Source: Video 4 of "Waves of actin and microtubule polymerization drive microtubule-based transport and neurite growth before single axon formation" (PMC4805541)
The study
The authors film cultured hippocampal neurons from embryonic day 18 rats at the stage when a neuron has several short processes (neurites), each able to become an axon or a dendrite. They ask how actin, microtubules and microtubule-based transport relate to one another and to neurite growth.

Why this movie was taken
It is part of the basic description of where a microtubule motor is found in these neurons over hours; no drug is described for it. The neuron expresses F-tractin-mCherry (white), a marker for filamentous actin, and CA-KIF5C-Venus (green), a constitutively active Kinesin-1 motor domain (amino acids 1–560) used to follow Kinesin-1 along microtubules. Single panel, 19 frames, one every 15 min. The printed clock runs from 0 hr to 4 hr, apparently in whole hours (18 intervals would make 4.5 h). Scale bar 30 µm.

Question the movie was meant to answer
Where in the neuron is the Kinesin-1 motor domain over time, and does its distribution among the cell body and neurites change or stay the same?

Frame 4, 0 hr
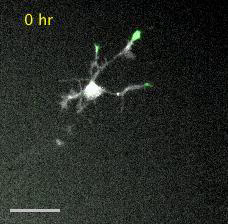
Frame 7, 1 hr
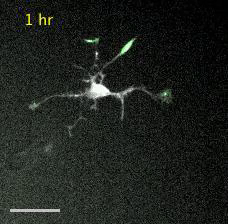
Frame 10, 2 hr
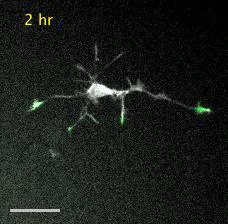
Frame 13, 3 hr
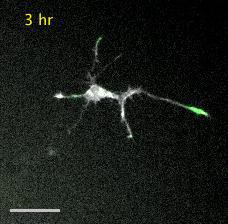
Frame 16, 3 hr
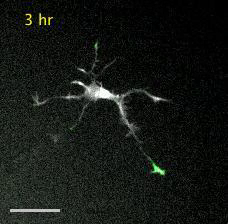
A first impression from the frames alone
A motor-filled end narrows into a smooth spindle before it empties. Seen: the front-runner goes from a spread cone through a bar and bulb to a spindle (frame 7), then empties by frame 10. The neighbour goes from a sideways end (7) through a compact tip (8) to a spindle (9), then empties (10). The broad process goes from a spread cone (11-12) to a spindle (13-14), then empties (15). Inference: the spindle may be a microtubule bundle gathered out of the splayed growth cone and losing its hold on peripheral actin, so shape may predict loss where brightness does not. The last winner is an exception: it elongates into a spindle (18) while growing, then forks (19). A thin actin thread lies ahead of the front-runner's and neighbour's spindles, whereas motor nearly reaches the winner's leading edge, so that may separate withdrawing from advancing spindles.

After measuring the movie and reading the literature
Motor-filled neurite ends narrow while being pulled back
In one young neuron three processes that gave up their cluster of kinesin motor first drew out into thin spindles while they were already being reeled back towards the cell body, but most other motor losses in the same cell had no spindle, so the shape is not a general warning of loss.

The claim that a spindle shape forecasts motor loss does not hold for the whole cell. When every motor-filled end in Video 4 is counted, only 5 of 13 losses came from a spindle, and spindles were not reliably lost more often within 30 minutes (9 of 15 against 13 of 36, p 0.135). The required comparison at equal motor brightness cannot be made, because the display saturates.

What the first reader saw is nevertheless there, in 3 of 3 described processes. The front-runner, its neighbour and the broad process go from spread or compact ends (aspect ratio 1.2-2.3) to spindles (3.9-5.5) and are empty at frames 10, 10 and 15. Within these three, spindles were emptied within 30 minutes in 5 of 8 end-frames, other shapes in 1 of 19. Without them the association vanishes.

Position explains most of it. The front-runner had already dropped back 11 µm as a bulb; the other two spindles appear in the same 15 minutes as fall-backs of 12 and 15 µm. Retreating spindles were emptied in 7 of 8 end-frames, advancing ones, including the winner's, in 0 of 3. Shape follows how an end has just moved, not how it moves next. The source paper's own figure shows a narrow kinesin streak in an advancing wave. The proposed actin gap fails: the broad process (1.2-1.3 µm) overlaps the winner (0-1.6 µm).

Video 5, one other neuron at five-minute steps, gives 3 of 3 elongated moments losing more than half the motor within ten minutes, against 5 of 30 other frames. In one process the motor body narrowed for about 15 minutes with its tip nearly still, spread down the shaft, and then the tip fell 8 µm. That is the only case of a possible lead.

The best explanation for these large ends is growth cone collapse with withdrawal of the motor-bearing core. The retreat is seen; a microtubule bundle, loss of actin adhesion and the pulling force are untested. The nearest paper opened shows bundled microtubules of a collapsed growth cone returning to the soma in another cell type; others link kinesin exit to retrograde microtubule movement and to retraction. One speaks partly against a simple version: retrograde flow was the same in neurites with and without kinesin. The source paper says growth lasts until the growth cone shrinks and shows backward motor movement, but its Methods do not score end shape.

What is left is a two-neuron count and one possible lead; deciding it needs many neurites at one-minute steps with a microtubule label.

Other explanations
1. Shape leads loss (about 12%). For: Video 5 upper-left, one process. Against: Video 4 AR does not correlate with next displacement (rho -0.07); frames before first large retreats had AR 3.27, 2.29, 1.82, 1.82; all-end test null.
2. Motor runs or detaches back along the shaft and smears out; shape is of the motor cloud (about 13%). For: Video 5 frame 18, 20.7 µm long at almost full neurite length. Against: front-runner's compact body slides with its end.
3. Selection of three striking examples among fluctuating shapes (about 10%). For: the association disappears without the three processes (4/7 versus 12/17). Against: Video 5 (3/3 versus 5/30), within-process shuffling p 0.006-0.014.
4. Motor-to-actin gap separates withdrawing from advancing spindles: not supported, 1 of 3 withdrawing spindles (broad process, 1.2-1.3 µm) overlaps the winner (0-1.6 µm).

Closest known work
Nearest: PMC3705140 (opened in passages): NG108-15 growth cones with actin and microtubule labels; in one collapse type microtubules are condensed in a bulb, bundled or looped, and move back into the soma with filopodia persisting. Same picture; different cell, no kinesin, no shape-versus-loss count.
PMC3087191 (opened in passages): Kif5c560-YFP moves back to the cell body upon process retraction in zebrafish retinal ganglion cells. Same coupling, no shape.
PMC9635826 (opened in passages): retrograde TRIM46 movement corresponds with Kinesin-1 exit.
PMC9635824 (opened in passages): retrograde microtubule flow in young neurons; flow the same with or without caKIF5C before axon formation.
PMC5741660 (opened in passages): growth cones pulled back 15-20 µm by incoming actin waves, abolished by blebbistatin.
PMC13538037 (opened in passages): actin waves retract neurites through myosin II; KIF5C enriched in extending ones.
Left as new: only a count, in two neurons, of spindle-shaped kinesin-filled ends against later loss, and one process narrowing before its tip fell.

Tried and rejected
Tests the claim needs: (a) spindle versus other ends of equal motor intensity: could not be run, because the merged display saturates; size matching at L>=9 µm gave 7/12 versus 3/15, p 0.057. (b) All ends, not chosen ones: came out null, p 0.135-0.49. (c) Shape before motion: against. (d) Gap: overlaps. (e) Microtubule label: not in these movies.
Also rejected: bleaching, splices. First Video 5 windows mixed processes and soma, redrawn. Searches found no report of growth cone shape forecasting kinesin loss, limited to open-access titles and abstracts.

